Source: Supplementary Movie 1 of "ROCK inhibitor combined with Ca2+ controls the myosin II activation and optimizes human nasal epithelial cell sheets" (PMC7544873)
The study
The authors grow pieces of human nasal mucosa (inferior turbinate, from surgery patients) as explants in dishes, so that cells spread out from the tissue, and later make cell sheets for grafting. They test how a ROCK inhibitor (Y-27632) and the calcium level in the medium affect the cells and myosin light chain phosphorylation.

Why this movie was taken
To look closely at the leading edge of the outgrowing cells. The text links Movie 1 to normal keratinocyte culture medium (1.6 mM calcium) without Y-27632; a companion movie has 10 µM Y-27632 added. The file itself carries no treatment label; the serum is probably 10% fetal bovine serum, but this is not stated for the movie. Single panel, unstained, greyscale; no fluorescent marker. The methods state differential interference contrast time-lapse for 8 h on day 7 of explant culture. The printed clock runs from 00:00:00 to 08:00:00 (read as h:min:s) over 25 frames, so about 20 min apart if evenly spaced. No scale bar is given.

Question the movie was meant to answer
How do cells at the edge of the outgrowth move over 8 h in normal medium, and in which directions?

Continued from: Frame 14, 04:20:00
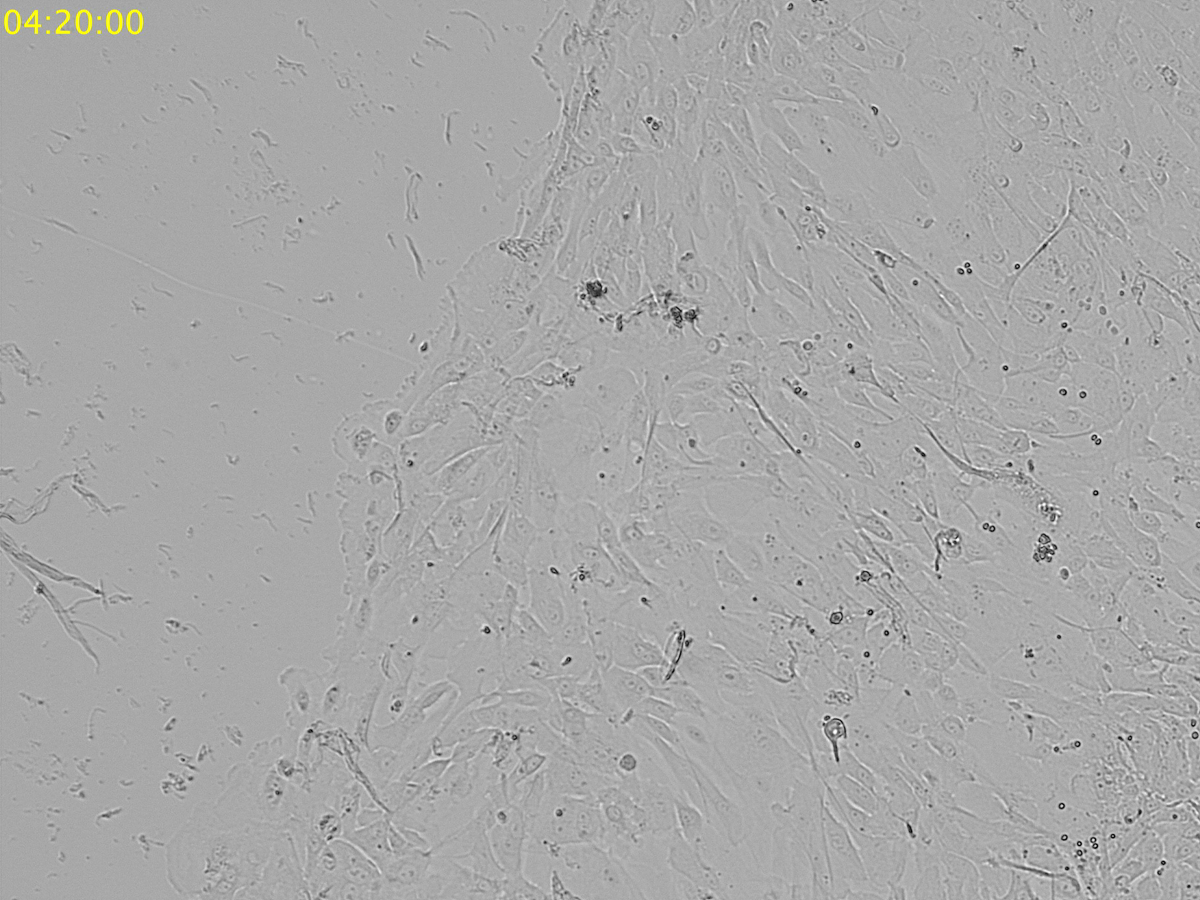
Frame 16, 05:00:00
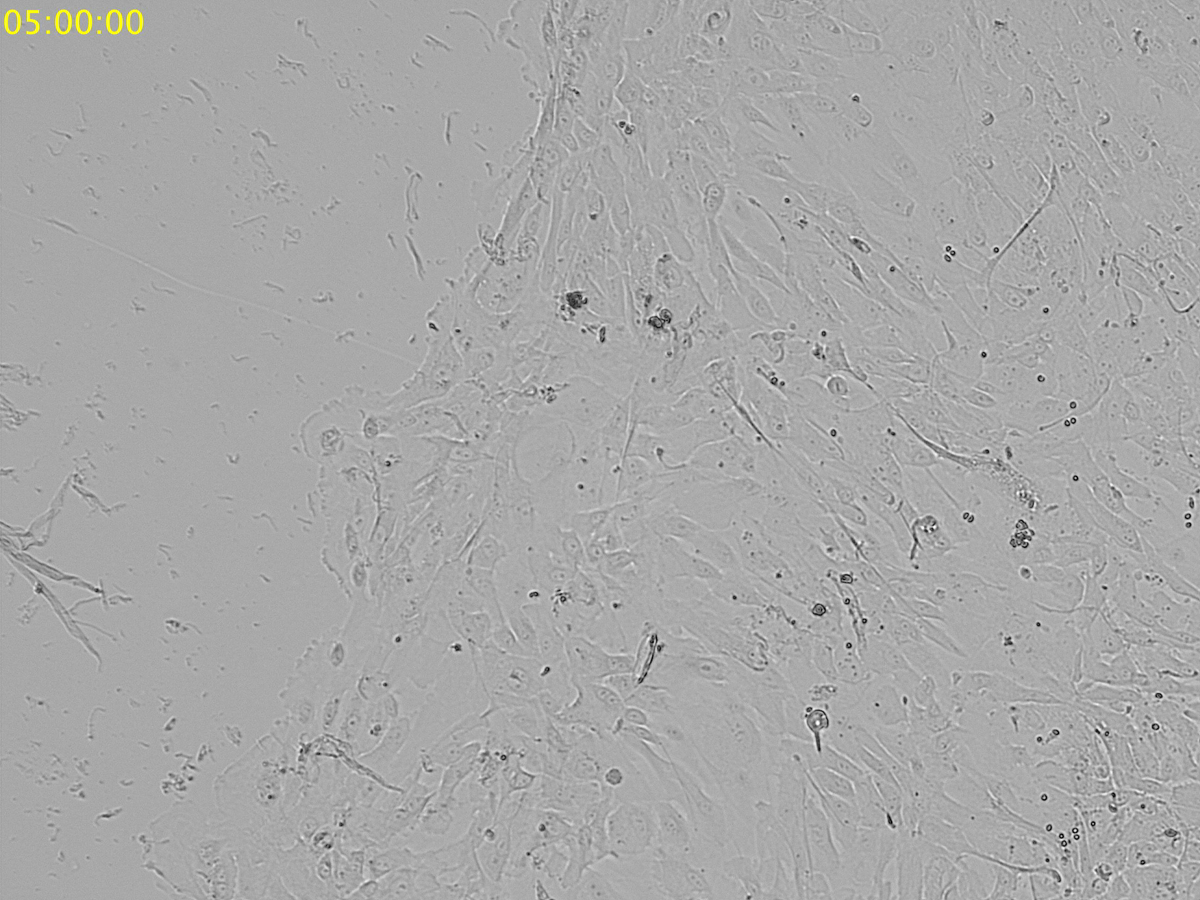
The upper front now converts its burst of spreading into translocation. The lamella thrown out by 04:20 gains little, while the narrow cells behind it move outward by about a nucleus length and close much of the gap. Their dark border persists and looks straighter, so lamellar growth did not dismantle it. Myosin contraction against fresh adhesions probably draws the bodies forward, though neither is labelled. Just below, the large rounded lamella that had bulged from the upper front since the start stalls and is partly drawn in, its cell showing a sharper outline.

A marginal cell leads the broad lobe, its nucleus moving farther than its follower's. Below it, another cell travels diagonally into the notch, partly along the edge, and its distance from the neighbour behind nearly doubles without a visible break. Followers here also veer toward the lower front, whereas deep cells keep moving more squarely outward, so the sheet fans. The shoulder stays stalled; at the lower tip, lamella advances ahead of almost stationary nuclei. One deep cell rounds by 05:00 with a single dark bar across it, as expected of chromosomes aligned at metaphase.

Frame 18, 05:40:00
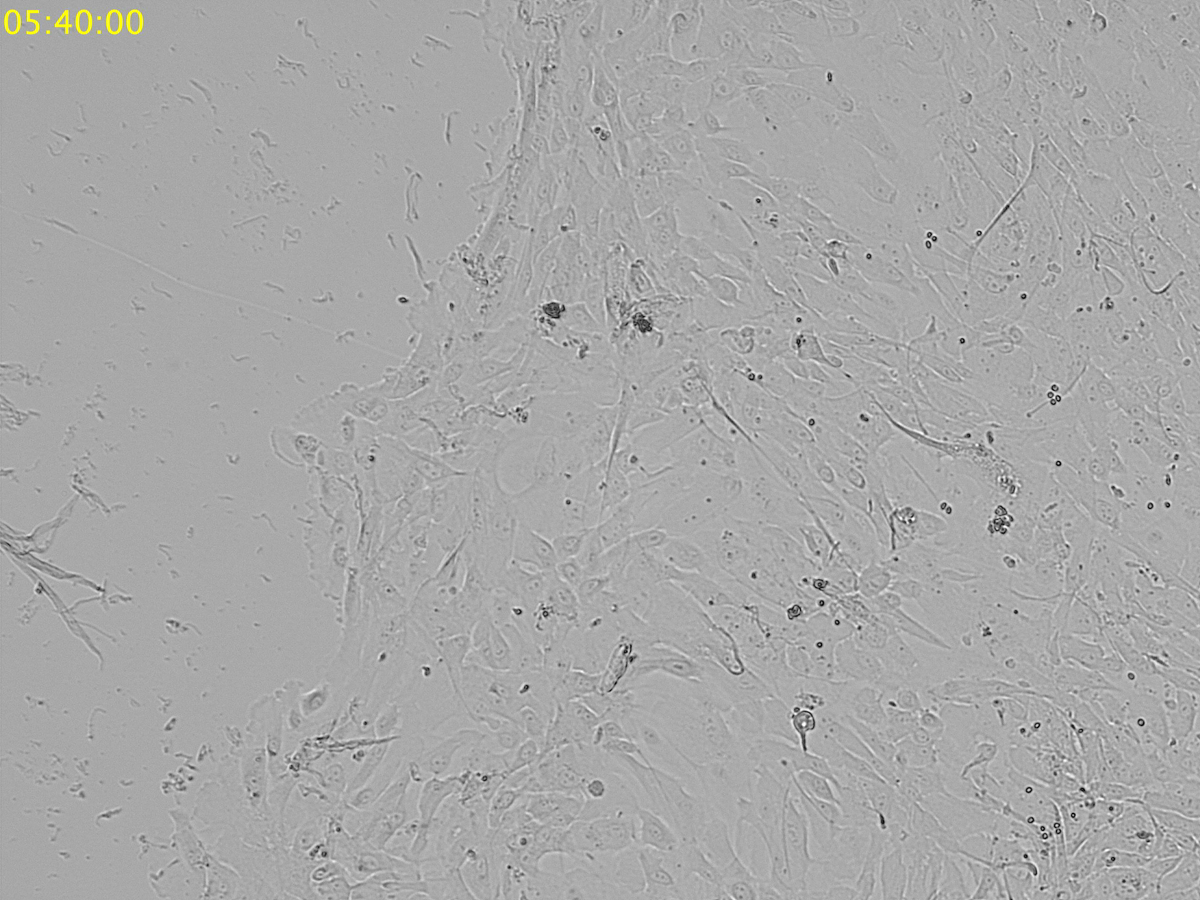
The epithelium still advances as one sheet, but marginal cells of the lower front now lose ground in one place and slide in another. At its tip, the lamella that had run ahead of its nuclei pulls back, already by 05:20, by roughly a nucleus length, leaving a ragged edge. This is the clearest pull-back so far, as expected when adhesions fail under contractile load, though neither is labelled.

The cell in the notch keeps heading toward the lower front and now moves more along the margin than outward. It trails a wide, thin stretch of sheet with no visible break. Its neighbours along the lower front slide the same way, and followers behind them join in, so the drift is regional rather than one cell's. The stalled shoulder beside it resumes spreading, and could be drawing it along through junctions.

The broad lobe's leader advances, with its lamella close to the nucleus, and fresh lamella reappears beyond the upper front's dark border. Dead cells riding deep in the sheet still move outward, veering apart, so the fanning persists. The rounded deep cell divides: by 05:20 its place is taken by two flattening cells with a bright border between them.

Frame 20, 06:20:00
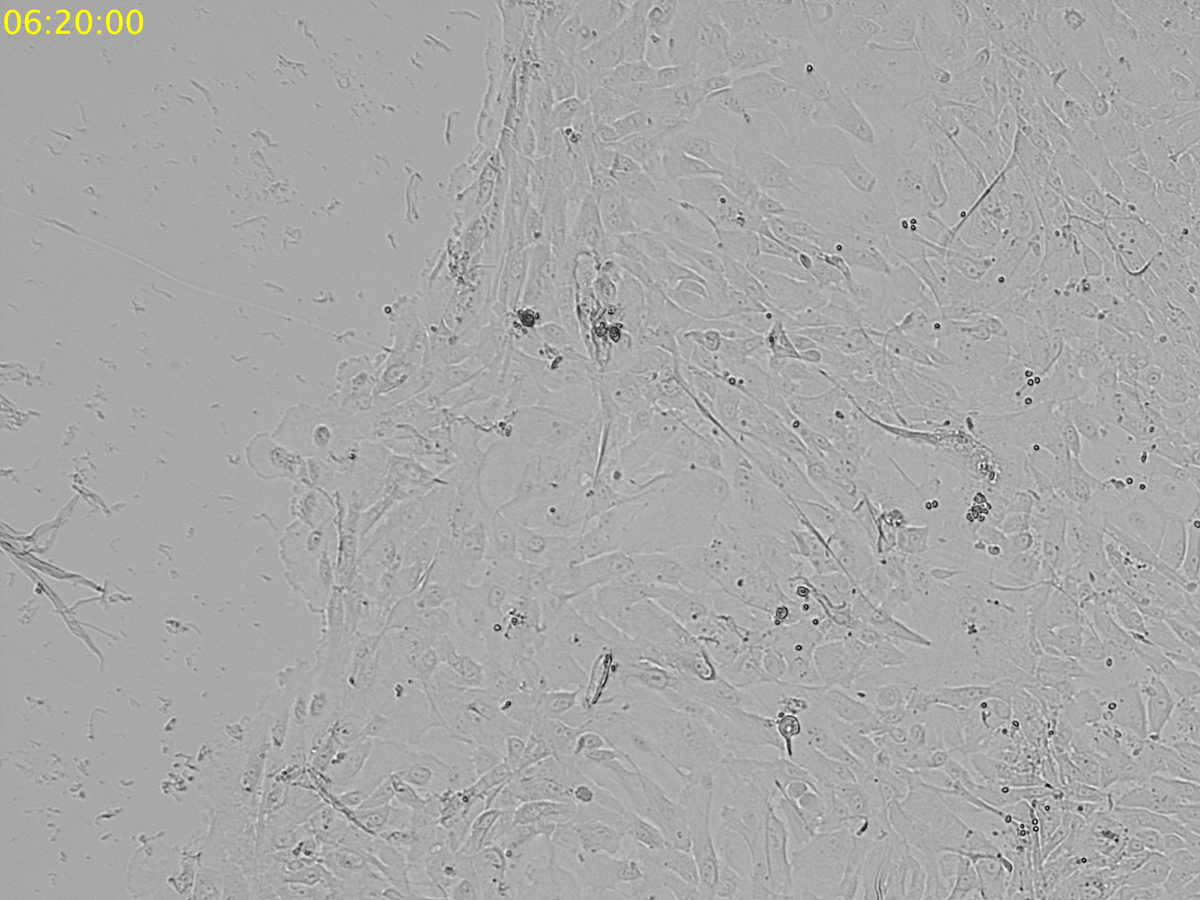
The epithelium advances almost along its whole front again, and the lower tip recovers from its retraction. A new lamella appears at its base by 06:00 and is broader by 06:20, closing the bay left beside the shoulder, so the pull-back was local and reversible, as expected if adhesions failed and Rac-driven protrusion then resumed.

The broad lobe's leader gains most of a nucleus length, and the cell behind it moves at least as far. Above them, other marginal cells spread into the recess below the upper front, whose cell bodies fill more of the space beyond the old dark border.

The thin sheet beside the notch moves outward without tearing, while lower marginal cells and their followers travel diagonally, more along the margin than straight out. Debris lying on these cells swings round, again suggesting shear. Deep dead cells still fan apart as they ride outward, so the sheet is probably pulled or crawls along diverging paths. One deep cell is round at 06:00 with a dark bar across it, and by 06:20 two rounded daughters sit side by side, so cells do complete division within the moving sheet.

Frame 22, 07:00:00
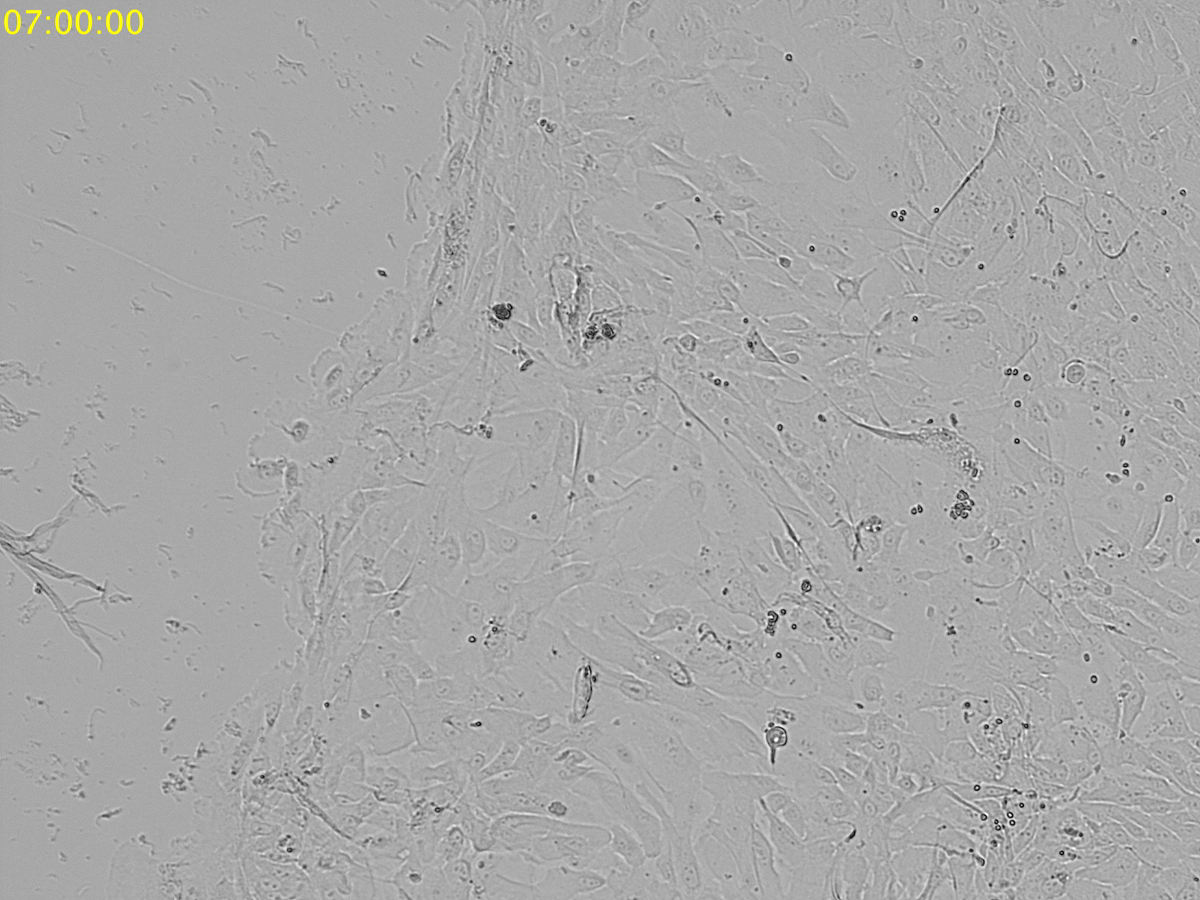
The upper front now leads, while the broad lobe's leading cell stalls and its followers catch up. Upper marginal cells gain a little over a nucleus length in 40 min, reaching debris stuck to the plastic. Lamella and narrow cell bodies advance together, so this is whole-cell translocation rather than another burst of spreading.

The lobe's leader keeps its outer limit almost unchanged, but by 07:00 its lamella is ragged and its body looks contracted, while the rounded cell behind moves most of a nucleus length closer to the edge. Failing adhesions under actomyosin pull would fit, or early detachment of that cell. Marginal cells just below still advance, so one leader's stall does not hold back the front.

Lower marginal cells gain less outward and keep drifting along the margin. Dead cells riding on deep cells keep fanning apart: those in the lower part of the sheet, which earlier moved toward the upper front, have swung round toward the lower front. A follower far back is round by 07:00 with a dark bar across it, probably in metaphase. The sheet shows no tear.

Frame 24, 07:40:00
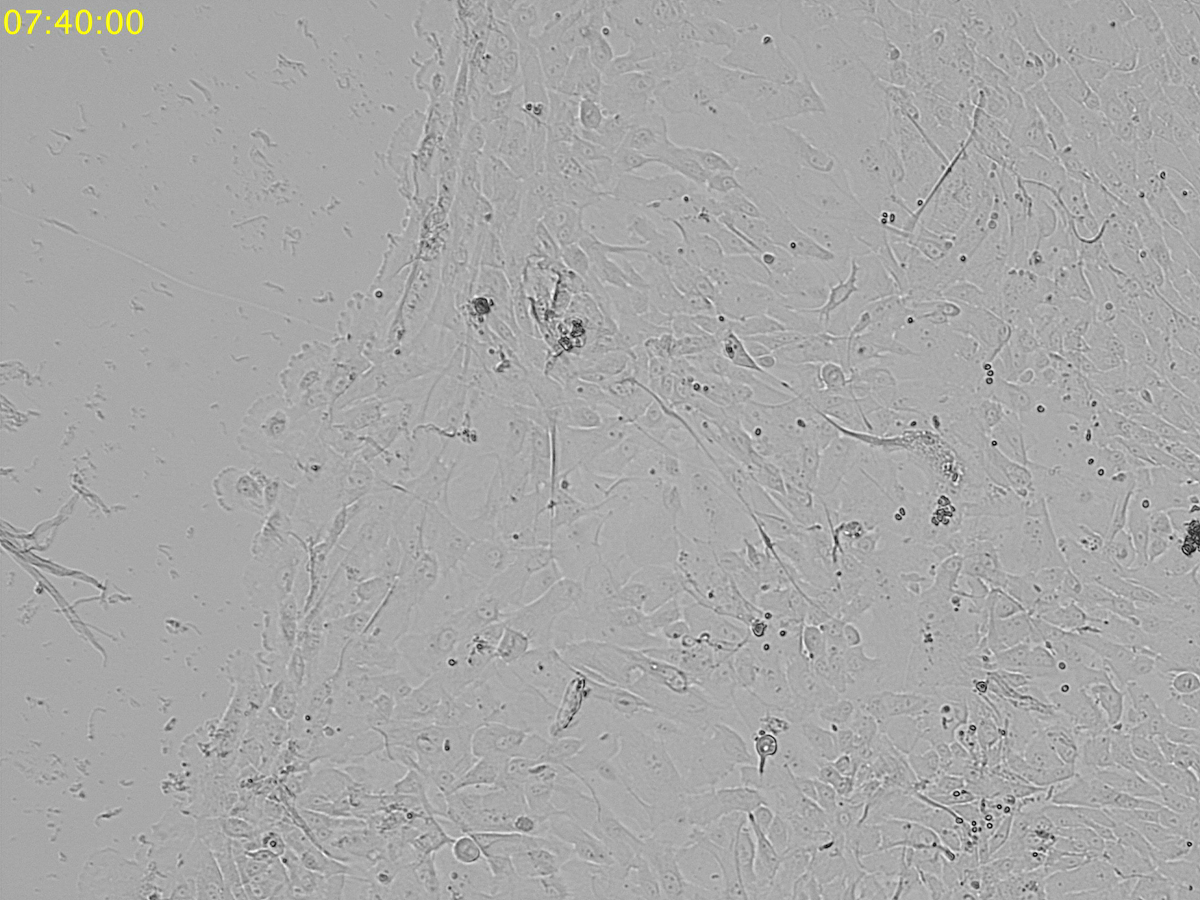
The broad lobe's leader recovers, and the whole front is protruding again. After its stall, the leader's body moves by about a nucleus length by 07:40, outward and partly along the margin, and regains a rounded, scalloped lamella. The rounded cell behind it flattens and fans out its own lamella. That argues against my suggestion that this cell was detaching; a transient contraction followed by renewed adhesion and Rac-driven spreading fits better.

The upper front keeps gaining: narrow marginal cells move about a nucleus length, while lamellae locally run farther ahead. Deep cells still move outward along diverging paths.

Three divisions overlap in the followers. The cell round at 07:00 is replaced by two small cells by 07:20. Another rounds by 07:20 with a bar across it and has split by 07:40. A third, behind the lower front, rounds by 07:20 and stays round. A strand of debris behind the front slips quickly back toward the explant while nearby cells keep advancing, so it has come loose and does not report cell retreat.

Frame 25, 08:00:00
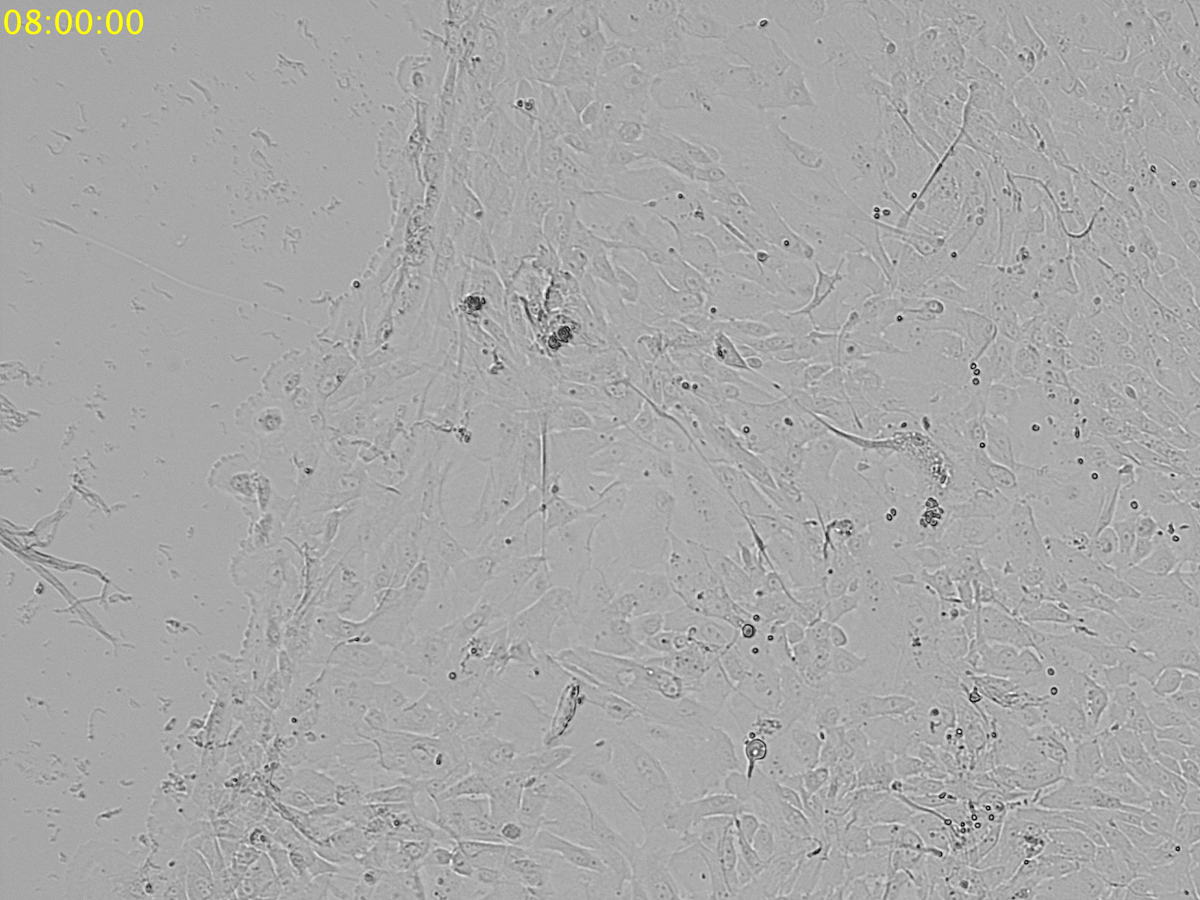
The epithelium ends the movie still advancing as one connected sheet, with no marginal cell breaking away. The upper front keeps spreading scalloped lamellae, and a marginal cell near its top now stands out with its own rounded lamella and nucleus. The broad lobe's leader slows to a small step, whereas dead cells riding on deep cells travel farther. Their paths still diverge, so deep traction or pushing probably spreads the sheet sideways as the margin crawls.

The round cell behind the lower front divides: by 08:00 two compact daughters sit where it was, joined at a bright border. A deep cell that rounded by 07:40 has flattened again, though its daughters are not clear.

Over 8 h, then, upper edge cells move mainly outward, while lower edge cells turn from advancing to sliding along the margin for hours, with bursts, pauses and one clear pull-back. Intact junctions plus actomyosin tension could explain the coordination; the Y-27632 movie is needed to test ROCK's part.

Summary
Nasal epithelial cells spread from the explant as a connected sheet. Marginal cells extend thin lamellae, presumably by Rac-driven actin assembly, and their bodies follow, probably drawn by actomyosin against new adhesions. Junctions appear to hold, since no lasting tear opens and no cell escapes between 00:00 and 08:00. The upper front gains about 12 nucleus lengths, the notch below the broad lobe least. Cells far behind travel as fast as the upper edge, carrying dead cells along.

Marginal cells advance in alternating bursts. The lower front sprints by 02:20 and stalls by 03:00. The smooth upper border begins to sprout lamellae by 04:00, and cell bodies catch up by 05:00. The lower tip pulls back by 05:40 and re-protrudes by 06:20. The broad lobe's leader contracts by 07:00 and spreads again by 07:40. At least eight followers round up and divide among moving neighbours. ROCK, myosin, actin and cadherin are unlabelled, so their roles are inferred from other work.

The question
Edge cells move collectively, but not in one direction. Upper edge cells move outward throughout, nearly at right angles to their margin, by about half to two thirds of a nucleus length per 20 min. Lower edge cells start outward, veer by 02:20, and from then until 07:00 move more along the margin than out; their followers join after about 05:00. Comparing 00:00, 04:20 and 08:00 shows the advance best, since debris stuck to the plastic largely stays put. Narrow cells lying along the upper edge move broadside. Local exceptions are one clear pull-back (05:20–05:40) and a leader's stall (07:00). The movie answers directions and pattern clearly for this one edge. It answers speed only partly, because no scale bar is given and 20-min sampling misses fast lamellar cycles. It cannot show what ROCK or calcium contributes, and its treatment is inferred from the text.

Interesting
Deep cells share the advance and turn together. In the middle and lower sheet their paths swing by about 60° between about 01:40 and 07:00, from toward the upper front to toward the lower front, while deep cells behind the upper front turn less and slow. The turn is clear, its cause is not. In other epithelia followers crawl on cryptic lamellipodia, and cells unable to make them fall behind (PMC8265563); crowding is the alternative. Traction-force microscopy and mosaic membrane labelling would test this.

A dark border persists behind new lamellae. In the upper front it survives the burst at 04:20 and is straighter by 05:00. It could be an actomyosin cable coexisting with protrusion; in other epithelia concave edges favour purse strings and convex edges lamellipodia (PMC12527913). I am moderately sure of the structure, unsure of its identity; phospho-myosin and F-actin staining, then laser cutting, would tell.

Cells divide while migrating. Round cells show a metaphase-like bar (05:00, 06:00, 07:00, 07:20), paired bars (01:00, 01:40, 02:40) or two daughters one frame later (05:20, 06:20, 07:20). I am confident of division, not of its contribution to spreading; blocking mitosis would test that.

